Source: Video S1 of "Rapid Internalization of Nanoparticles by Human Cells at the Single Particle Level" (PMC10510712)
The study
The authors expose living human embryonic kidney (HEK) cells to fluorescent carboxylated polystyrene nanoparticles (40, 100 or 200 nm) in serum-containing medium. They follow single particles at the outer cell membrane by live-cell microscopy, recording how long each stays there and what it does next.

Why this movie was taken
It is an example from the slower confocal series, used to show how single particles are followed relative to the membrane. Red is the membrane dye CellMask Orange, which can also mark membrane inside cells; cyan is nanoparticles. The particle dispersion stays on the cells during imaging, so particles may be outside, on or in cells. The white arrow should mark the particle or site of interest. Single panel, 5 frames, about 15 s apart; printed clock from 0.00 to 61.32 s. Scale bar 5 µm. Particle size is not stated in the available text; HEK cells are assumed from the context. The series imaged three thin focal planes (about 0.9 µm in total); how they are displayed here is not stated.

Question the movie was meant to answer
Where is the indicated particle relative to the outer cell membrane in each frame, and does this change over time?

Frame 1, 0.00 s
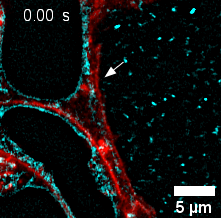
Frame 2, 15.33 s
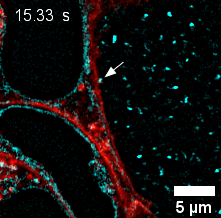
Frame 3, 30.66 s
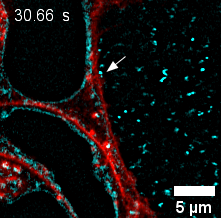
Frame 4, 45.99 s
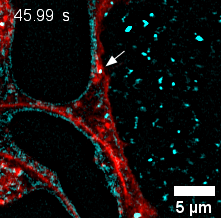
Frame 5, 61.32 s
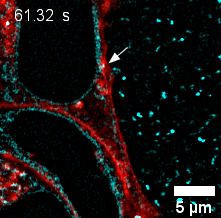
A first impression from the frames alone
Apparent outside-to-inside change of the indicated particle as the cytoplasmic rim narrows and CellMask signal concentrates around it. Seen: the spot touches the medium side of the CellMask margin at 30.66 s, lies about half a micrometre inside it at 45.99 s, and about 0.7 µm inside, dimmer, at 61.32 s. In the last two frames it coincides with a CellMask-rich streak 2-3 µm long. The nucleus and margin move outward over the same interval. Established: uptake of one small particle needs a pit or vesicle far smaller than this streak. Inference: a shifting cell edge or a membrane fold may have enclosed the spot in the image, so the apparent entry could be driven by cell deformation rather than by a pit.

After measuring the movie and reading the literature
Nanoparticle entry beside a shifting cell edge
In one filmed event, a spot marked by the authors as a 40 nm particle is just outside a cell and 15 seconds later about half a micrometre inside it, but the whole field shifted sideways meanwhile and the cell's rim did not thin, so the film cannot show whether the particle entered or the edge moved past it.

First the limit: this is one event in one cell. The tests that would decide it (separate planes, a fixed marker, faster tracking, a quencher) cannot be run on this file.

The movie follows a 40 nm polystyrene particle at a HEK cell edge every 15.33 s, and the authors present it as adsorption then internalisation. The first reader asked whether changing cell shape, rather than endocytosis, put the particle inside.

The positional part holds. The spot is 0.1-0.3 µm outside the CellMask edge at 31 s, 0.5-0.7 µm inside at 46 s and 0.8-1.0 µm inside at 61 s. At 46 s it lies on saturated CellMask signal in a streak about 2.2 µm long, without bleed-through. At 61 s it is dimmer and beside a perinuclear cyan band, so its identity is weak. The authors report leaked dye in 40 nm data; that this makes the band is inference.

The mechanical part is unresolved and partly wrong. The rim did not narrow during the crossing: it thinned from 2.0 to 1.5 µm before and widened to 1.7 and 1.85 µm afterwards. The margin moved outward, but so did 6 of 6 regions tested, by 3-6 px, and one common shift raises correlation from 0.70 to 0.84. Relative to its own rim, the edge advanced just over 1 px and the spot moved about 5 px inward. Against that, in image coordinates the spot barely moved and the edge passed it. If the common shift is stage drift, the particle moved in; if it is collective cell motion, the cell moved past it. An earlier drift estimate for the lower-left cell disagreed, and the upper cell moves non-rigidly in the last interval. The streak has a dim precursor moving with the rim, so it probably predates the particle's arrival, though it grew.

I lean to ordinary entry, at about even odds, into a rim that already held a stained structure. The chief rival is replacement by another spot: three lie at the edge at 31 s.

The full combination repeats in 0 of 5 other movies; S2 partly resembles it, while S3 shows inward movement past a still edge. The event itself is in the source paper, the nearest work opened, as are stained structures at entry, although its caption lists Video S1 as lacking one. The fast series excluded moving membrane; I found no such step for the slow series. What remains is a caution about reading inside and outside when the field shifts, not new biology.

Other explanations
(1) Object replacement, about 0.26. FOR: three spots near the edge in frame 3; medium spot density 0.0011-0.0016 per px² gives 20-27% chance of a spot within 8 px, the size of the frame 2 to 3 step. AGAINST: about 0.7% within 1.3 px, the image step from frame 3 to 4, although this assumes medium density and an image frame that matters. Cyan maxima of 163 and 140 at (63,90) and (70,90) lie 4-5 px from the streak precursor in frame 3; they sit in the perinuclear band and, moved with the rim, land about 5 px or more from the frame 4 spot, so they are poor but not impossible sources. (2) First reader's reading, a moving edge or fold encloses the spot, about 0.16. FOR: spot nearly fixed in the image while the edge passes it; streak brightens; upper cell moves non-rigidly. AGAINST: neighbouring cells shift too; the rim widens; if the lower-left cell's 3 px is drift, cell and edge motion supply about half of the depth change and the spot the rest. (3) Spot above or below a sloping edge, or a change of displayed plane, about 0.08. FOR: three planes, display not stated, z resolution 350 nm. AGAINST: spot compact and saturated at 46 s. Membrane is imaged before particles in each plane, which for an outward-moving edge underestimates depth and cannot create the entry.

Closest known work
Nearest opened: PMC10510712, the source. Same: it reports this event as internalisation, and Fig. S11a shows a 100 nm particle entering with a CellMask structure extending inward. Left over: only that in this one movie the whole field shifts during entry and that the spot overlaps bright stain despite the S11 caption; these are cautions on reading the data, not new biology. PMC4273230 (opened, selected passages): nanoparticle uptake in CellMask-stained live cells by size; no single-event edge analysis in those passages. PMC4689489 (abstract only): ruffle closure forming macropinosomes, the known process a fold would resemble. PMC11903687 (abstract only): single-vesicle tracking with super-resolution views of invaginations.

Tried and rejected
Rim narrowing during the crossing: rejected by width. Edge sweeping over a particle fixed in the image: strong at first (spot x 99.98 then 99.93, edge +6 px), weakened but not excluded once all regions were found to shift. Conflicting drift estimates: a check phase correlation for the lower-left cell against; I prefer a check because annotations were masked, but block shifts in a check scatter from 3 to 8 px in x, so drift is uncertain by 2 px or more. Red bleed-through: excluded. A check stopped with an error; only its frame 1-4 densities are used. S2 edge detection failed on ruffles. A check only located annotations and was cut off. Six searches found no paper on edge motion producing apparent nanoparticle entry; weak evidence of absence. Not run: plane separation, fixed-marker registration, quenching.

